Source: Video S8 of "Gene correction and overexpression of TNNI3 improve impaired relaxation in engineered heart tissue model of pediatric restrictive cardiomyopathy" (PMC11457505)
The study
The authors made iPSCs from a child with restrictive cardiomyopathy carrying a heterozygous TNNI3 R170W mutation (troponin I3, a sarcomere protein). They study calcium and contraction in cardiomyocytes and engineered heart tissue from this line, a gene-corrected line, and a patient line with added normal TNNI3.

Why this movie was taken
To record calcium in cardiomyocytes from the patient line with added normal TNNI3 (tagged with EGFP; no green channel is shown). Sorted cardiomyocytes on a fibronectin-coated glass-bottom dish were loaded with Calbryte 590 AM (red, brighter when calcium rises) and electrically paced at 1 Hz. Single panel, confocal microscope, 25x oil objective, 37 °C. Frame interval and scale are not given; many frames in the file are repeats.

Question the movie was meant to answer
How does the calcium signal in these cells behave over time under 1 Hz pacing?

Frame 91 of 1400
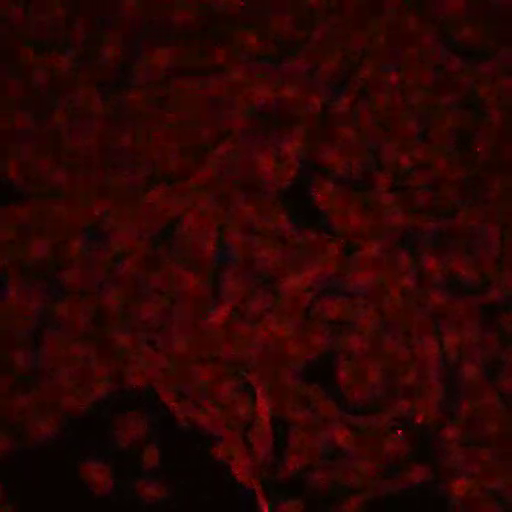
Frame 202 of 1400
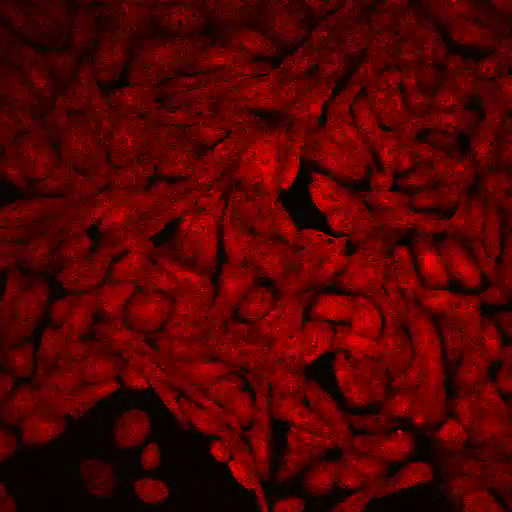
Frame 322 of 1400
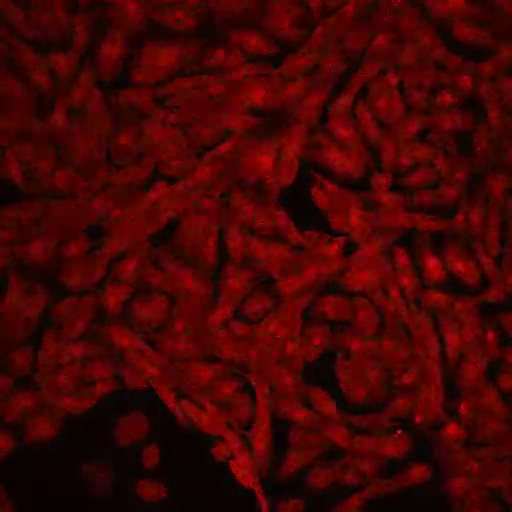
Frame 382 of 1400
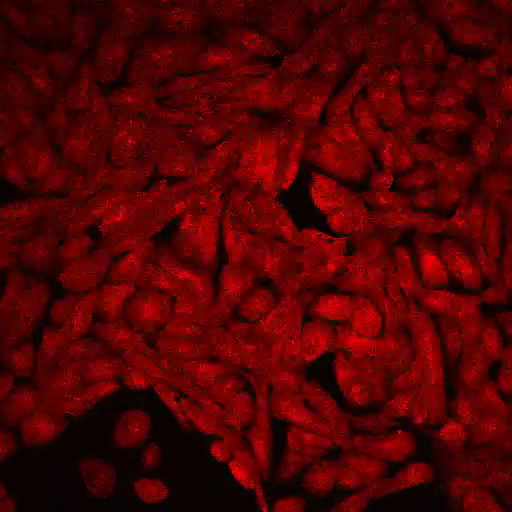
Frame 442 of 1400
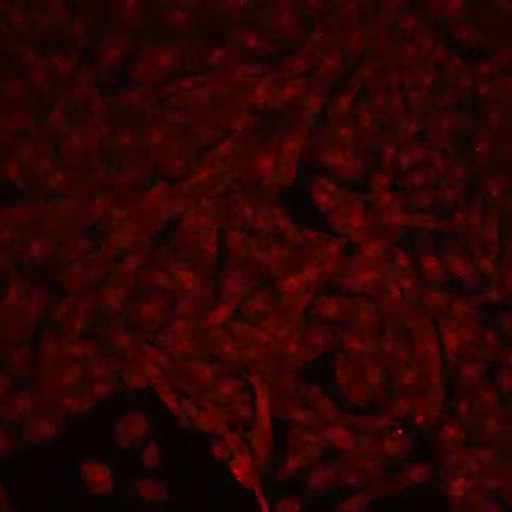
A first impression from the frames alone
An isolated cardiomyocyte answers every second pulse for the whole recording. Seen: this cell brightens on all eight odd-numbered beats and on no even-numbered beat, while the sheet and another detached cell fire every time. It is raised at frames 240, 442, 600, 959, 1135 and 1315, and dim at 120, 480, 839, 1015, 1195 and 1399. Its transient is slow and still holds some of its gain when the next, unanswered pulse arrives. Established: a long action potential or incomplete recovery can give 2:1 capture, and calcium alternans can give alternating release. Inference: the lack of even a small rise on silent beats favours 2:1 capture through long refractoriness over graded alternans. An intrinsic rhythm locked at half the rate is also possible. If long calcium and long refractoriness go together, this cell could show the slow-relaxation defect without neighbours to mask it, but its TNNI3 level is unknown.

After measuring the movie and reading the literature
One lone heart cell answers alternate pulses
In a dish of heart muscle cells paced once a second, one of four separate cells shows a large, slow calcium rise on every second pulse and none on the others, while two of its neighbours skip one or three pulses and the connected sheet shows no skipped pulse.

The cause could not be tested: the movie has no voltage signal, no change of pacing rate or strength, and no period with pacing off. What can be tested is the pattern, and it holds.

The field has a beating sheet and four detached cells in a bare patch. The sheet lights up on all 16 pulses. One detached cell rises on 8 of 8 odd pulses and 0 of 8 even ones. On silent pulses its calcium keeps falling; the averaged rise is under 2% of its normal transient. Nothing else in the field alternates. Bleed-through, saturation and drift do not explain it.

The cell is also slow: 0.23-0.30 s to peak and about 0.5 s to fall by 80%, at or beyond the extreme of 890 sheet patches. It lies outside the paper's plotted range for rescued cells. Yet when the unanswered pulse arrives only about 10% of its calcium gain remains.

The first reader missed that two of the three other detached cells also fail: one on pulses 8, 11 and 13, the other on pulse 11. This suggests that uncoupled cells here are only just excited by the pulse. But the evidence is mixed. The small cell's failure follows its slowest transient, and the bottom cell's failures tend to follow slightly slower ones, a trend that depends on leaving out beat 1 and is uncorrected for several measures. Slow recovery may therefore contribute in these cells too.

I favour 2:1 capture in this one cell: strict alternation needs memory of the previous beat, and incomplete recovery supplies it. How much is long refractoriness and how much a weak pulse cannot be told. A stimulator that alternates polarity is possible, though the neighbour's failures fall on both parities. A slow intrinsic rhythm locked to the pulses is also possible: onset lag wanders by about 60 ms, but never slips a cycle. Calcium alternans with intact action potentials is less likely.

Video S1 shows no such cell, but it has only four small isolated objects; S2 has none. Absence there says nothing about genotype.

The paper shows transient shape only, with no multi-beat trace, in Figures 3 and 5 and the graphical abstract. The nearest paper opened reports easier alternans in troponin T-mutant iPSC cardiomyocytes (PMC9061684). What remains new is a single-cell, all-or-none instance at 1 Hz. Its use is practical: per-cell averages from isolated cells should check that each pulse was answered. That this cell escaped the TNNI3 rescue is an untested idea.

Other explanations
1. Stimulator alternating pulse polarity, with this cell excitable by one polarity only (about 10%). FOR: gives exact alternation without memory. AGAINST: the bottom cell's 3 failures are 1 even and 2 odd; left-right sheet timing does not alternate (0.115 against 0.126 frame), but this test is weak because the sheet fires within about a frame. No pulse shape or voltage found in the Methods passages read.

2. Intrinsic ~0.5 Hz rhythm entrained 2:1 (about 13%). FOR: these cells beat spontaneously; intervals range from 177.4 to 185.4 frames and the lag drifts 7.6 to 2.1 and back to 7.5, which is a point against simple driven capture. AGAINST: no slip over 8 cycles; always after the pulse. Needs pacing off: not possible here.

3. Full calcium alternans with an action potential on every beat (about 9%). FOR: slow calcium handling. AGAINST: no small rise in the average (under 2%). Voltage needed.

4. Imaging or compression artefact (about 3%). AGAINST: neighbours fire on the same silent frames; flat background.

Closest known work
Nearest: PMC9061684 (passages opened). iPSC cardiomyocytes with troponin T R173W, field-stimulated, have slow calcium rise and decay and a lowered frequency threshold for action-potential and calcium alternans, attributed to myofilament calcium buffering. Same: slow transient plus beat-to-beat alternation in a troponin-mutant line. Left as new: all-or-none every-second-pulse response at 1 Hz, in 1 cell, in a TNNI3-rescued line.

PMC10850090 (passages opened): isolated iPSC cardiomyocytes vary more than monolayers; over 95% of monolayers pace at 1 Hz. Differs: patch clamp, atrial-like, no 2:1 response in the passages read.

PMC9445301 (passages opened): cell-to-cell imbalance of mutant and normal TNNI3 mRNA and variable force. Differs: cTnI R145W, patient tissue, no pacing.

PMC5974370 (abstract only): shock thresholds of isolated cardiomyocytes read by calcium.

2:1 capture is textbook physiology (established knowledge).

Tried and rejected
Alternation inside the sheet: none. Small rise on silent beats: none in the odd cell's average; 5-7 level bumps in the bottom cell on missed beats 8 and 13 slightly exceed its quiet range of 2.7-4.9, so a weak sub-response there is neither claimed nor excluded. Cell area as a contraction readout: follows brightness and compression, not usable. Alternating stimulus direction in the sheet: none at this frame rate. Sheet pixels 'missing' beats at beat 1 or all but beat 1: early compression blocks. My first draft said the neighbours' transients were brief and fully recovered before every failure; a check shows that the small cell's preceding transient was its slowest, so this was withdrawn.

